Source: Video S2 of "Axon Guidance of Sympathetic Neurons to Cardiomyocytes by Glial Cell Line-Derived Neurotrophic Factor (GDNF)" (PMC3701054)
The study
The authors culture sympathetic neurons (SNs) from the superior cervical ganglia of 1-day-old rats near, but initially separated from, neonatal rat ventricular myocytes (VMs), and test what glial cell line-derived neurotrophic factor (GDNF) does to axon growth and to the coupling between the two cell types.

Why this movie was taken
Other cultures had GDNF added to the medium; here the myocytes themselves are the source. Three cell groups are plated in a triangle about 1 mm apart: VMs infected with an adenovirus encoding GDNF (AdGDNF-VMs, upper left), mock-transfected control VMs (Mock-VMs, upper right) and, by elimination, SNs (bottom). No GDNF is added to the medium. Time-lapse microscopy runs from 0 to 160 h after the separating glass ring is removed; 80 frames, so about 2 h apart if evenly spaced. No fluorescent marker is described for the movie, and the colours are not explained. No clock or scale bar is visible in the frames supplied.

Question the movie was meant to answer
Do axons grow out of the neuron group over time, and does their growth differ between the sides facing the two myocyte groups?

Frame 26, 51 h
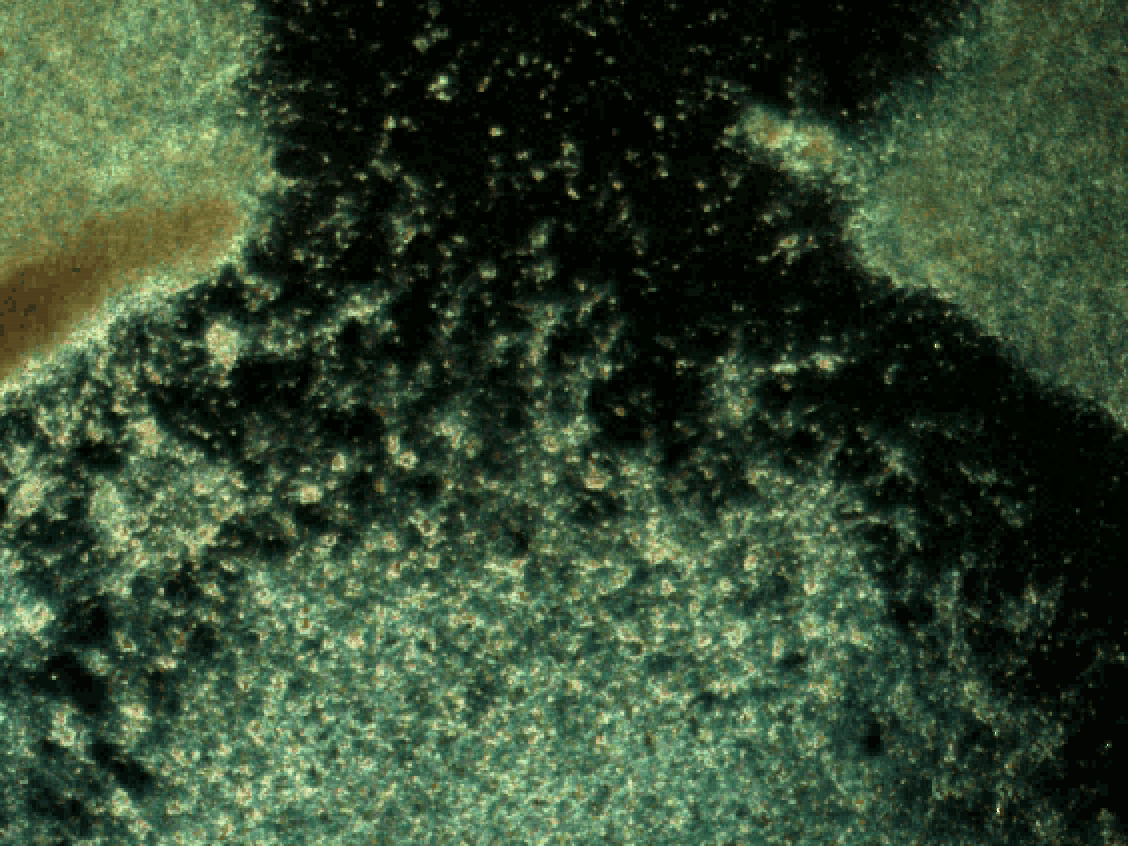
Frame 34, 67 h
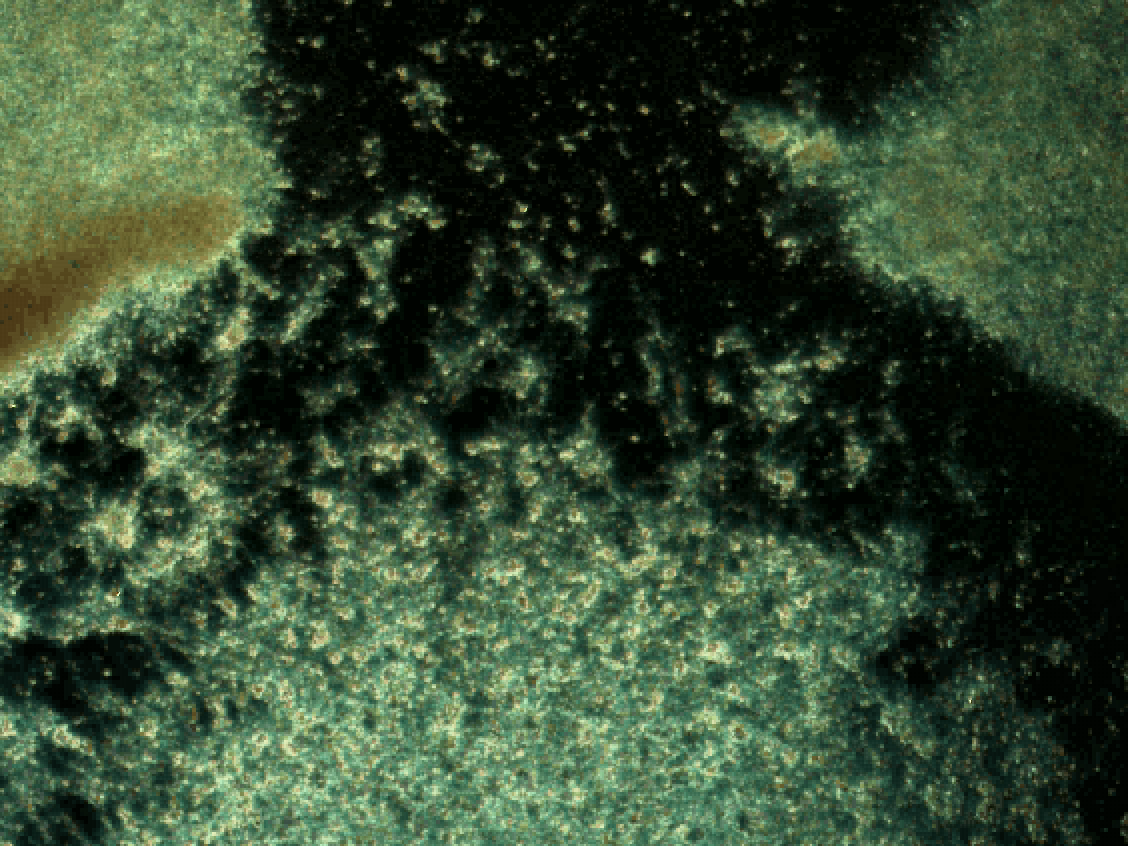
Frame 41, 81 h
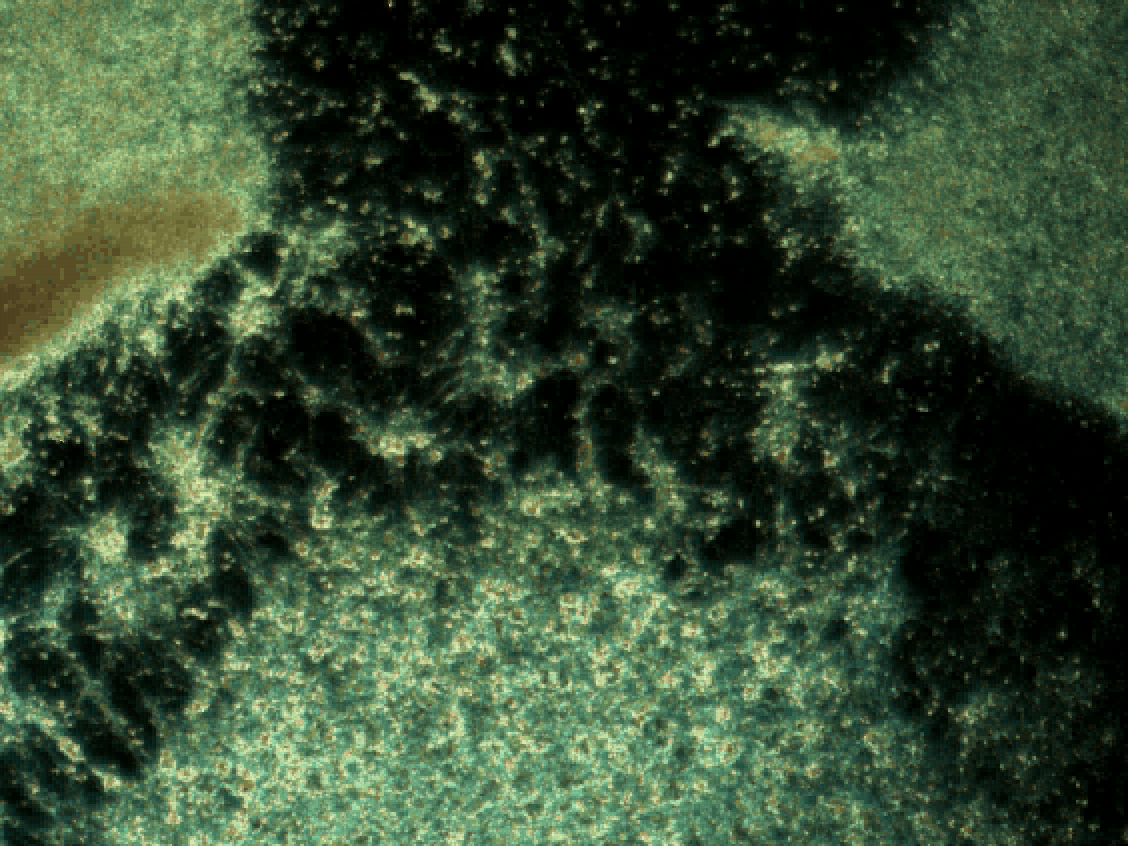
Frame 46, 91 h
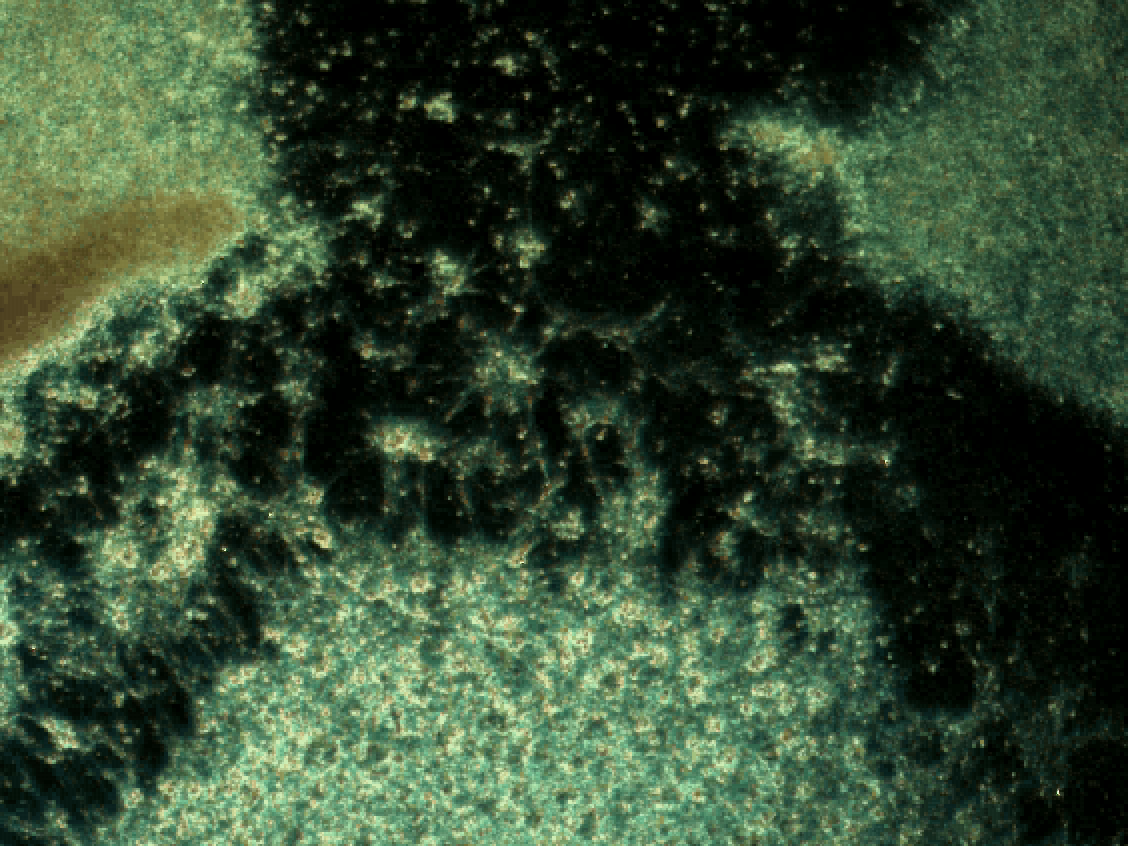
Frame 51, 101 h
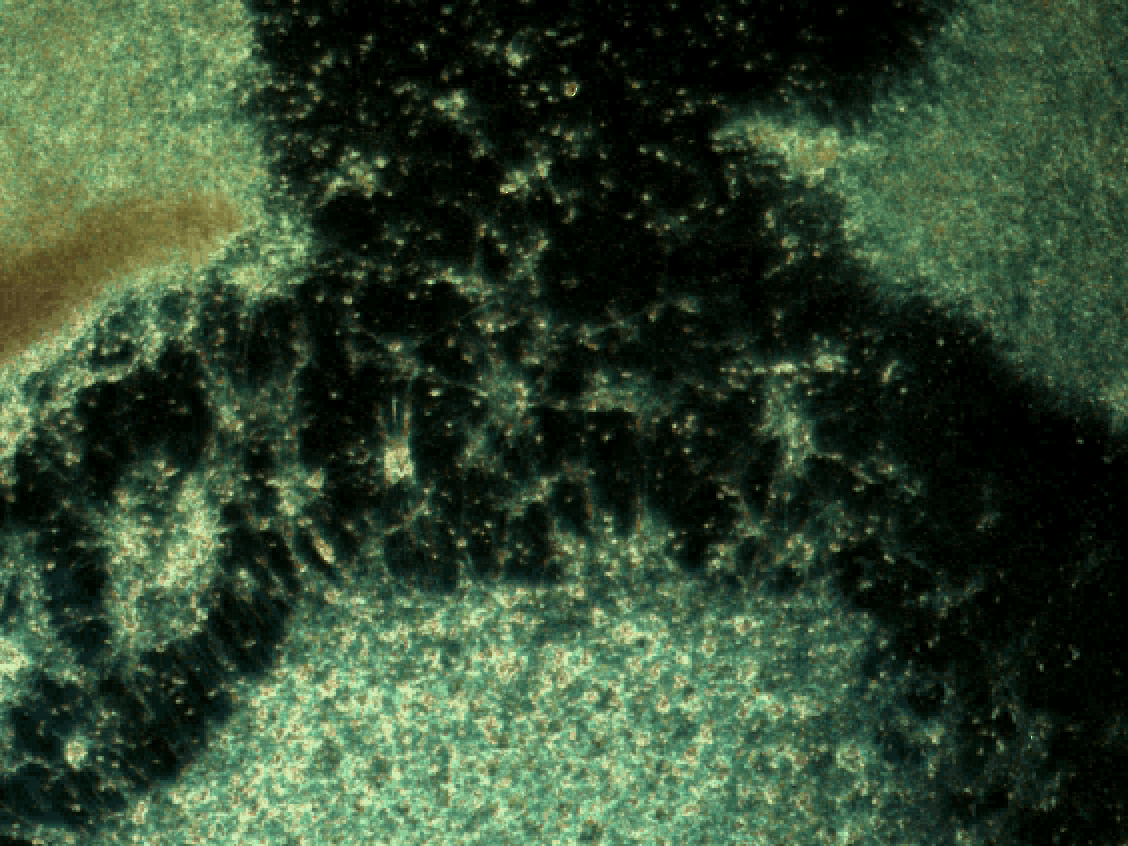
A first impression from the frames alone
The neuron sheet tears along a line parallel to its own edge, first as separate holes and then as a gap crossed by parallel fibrils. The frames show separate dark holes at about 45-55 h, lying in a row between the island and the mass. By 63-77 h they have merged into a gap crossed by fine, roughly parallel strands. By 117 h the strands are long and straight. The break lies next to the neuron mass, not at the AdGDNF-VM margin, where material persists. Inference: a cohesive sheet under tension fails by opening voids, and the bridges left between them are drawn into fibrils, as in crazing or dewetting of a film. Many of the radial 'axon-like' strands facing the AdGDNF-VMs may therefore be remnants of a continuous sheet and not processes that grew toward a target. This goes beyond the notes' general 'tension' because it predicts where and in what order strands appear.

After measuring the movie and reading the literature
Shrinking neuron mass leaves fibre bridges behind
In one culture the neuron mass drew back inside its original edge while clusters outside it on the side facing the GDNF-making heart cells stayed almost still, leaving a gap crossed by strands, so some straight "axons" seen late may have been stretched or uncovered by the retreat; whether each strand arose that way was not shown.

What could not be tested comes first. No strand could be followed from a bridge between two holes to a late fibril, and no growth cone can be seen, so strand origin is inferred. Cell type, contractile force and any role of GDNF are untested. The hole sequence is in one movie.

What is seen is retreat. By the second day a patchy fringe surrounds the plated neuron mass. Between frames 23 and 33 several separate dark holes lie in it; at frame 35 most of the hole area is in one, and after some re-division the gap is single by frame 52. The mass edge ends inside its first-frame position in 6 of 6 sectors. Inside the mass, texture flows inward in all 7 time windows in 3 of 3 sector groups, and the method recovers an imposed shift. In 2 of 2 left sectors the outer margin of the gap hardly moves. In the centre and on the Mock side the outer material did drift inward at first. Images are stable over these frames.

The first reader's account needs narrowing. The fringe was never a continuous sheet, having holes from frame 5; on the left the break starts near the old plating edge; and the centre and Mock side open too.

Are the strands remnants? Strand number does not fall with distance from the mass, and blank substrate gives none, which fits uncovering but also fits axons that had crossed earlier. Counts at exposure do not help, because the counter scores mass texture alike. On the left, peaks dip and later recover, and in the next sector contrast rises, which allows later growth or bundling. Strand pattern survives 4 h at 5 of 5 radii but 16 h at 1 of 5. A sudden release when the holes merged is not supported, since left flow first fell. I therefore put uncovering or lengthening at about 60% and new tip-first growth at about 25%.

Video S1 also shows neurons condensing and leaving strands, by eye; Video S3 shows no gap. Fig 5A and 5B show the compacted mass and the strands, but the passages found discuss only axon searching. Its neurofilament measure was made on the myocytes and does not rest on these strands.

The nearest opened paper reports contractile hole opening and retraction in smooth muscle sheets; explants pulling their axons and towed axons are known too. What is left as new is the setting, and a caution about reading late radial strands as directed growth.

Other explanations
1. Tip-first growth of new axons into the open gap as the main source (about 25%). For: authors' reading; L1 peaks recover and CL contrast rises after exposure; tips cannot be seen. Against: no fall in count with distance from the mass, a weak test. A mixture with the preferred account is likely.
2. Strict crazing of a cohesive sheet, each strand from one inter-hole bridge (about 10%). For: holes merge; bridging strands at frames 30-38. Against: patchy from frame 5, non-monotonic merging, pattern lost.
3. Cell death or detachment without retraction (about 3%). For: some loss of cells cannot be excluded. Against: inward flow and moving inner margin.
4. Imaging artefact (about 2%). For: contrast jump at frames 4/5, before the event. Against: stable frames 23-59, zero holes in the core.

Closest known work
Nearest: PMC10008632 (opened). Smooth muscle sheets open contractility-induced holes, modelled as brittle fracture of a viscoelastic material, then retract into clusters; blebbistatin slows or blocks it. Same: holes, retraction, compaction. Differs: muscle; bridging cells tear off, while here strands cross the gap to the end of the movie.
PMC5478281 (opened): contraction of olfactory explants pulls their axon network. Same: a contracting mass loads its own axons. Differs: explant, minutes to hours, no row of holes.
PMC10534818 (opened): low substrate adhesion gives neuron clusters; neurites draw clusters together. Same end state; no hole sequence in the passages read.
PMC7780124 (opened): axons spanning two substrates lengthen when towed at 1-3 mm/day. Shows lengthening is feasible; towing imposed.
PMC6783273 (opened): cortical neurons cluster by migration; no fracture in the passages read.
Left as new: only the setting, a sympathetic neuron-myocyte guidance assay in which the mass parts from its fringe, in 1 movie.

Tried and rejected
- Steepest-drop edge finder jumped between structures; replaced by thresholds and gap margins. The threshold edge is also noisy before frame 30.
- Strand angles against texture before exposure: 3 of 5 radii above null at 4 h, 1 of 5 at 8 h; one radius gave -0.54 at 16 h before and 0.46 at 24 h before. Inconclusive.
- Peak counts at the moment of exposure cannot tell strands from mass texture; withdrawn as proof.
- Anchor release after merger: rejected; flow first fell, then rose in all three groups.
- A large left-right strand difference: not claimed (8-13 per 45 deg against 3-9 per 32 deg).
- CR peaks fall from 1.0-1.3 to 0.7 per 10 deg by 32 h, so strands are not simply kept there.

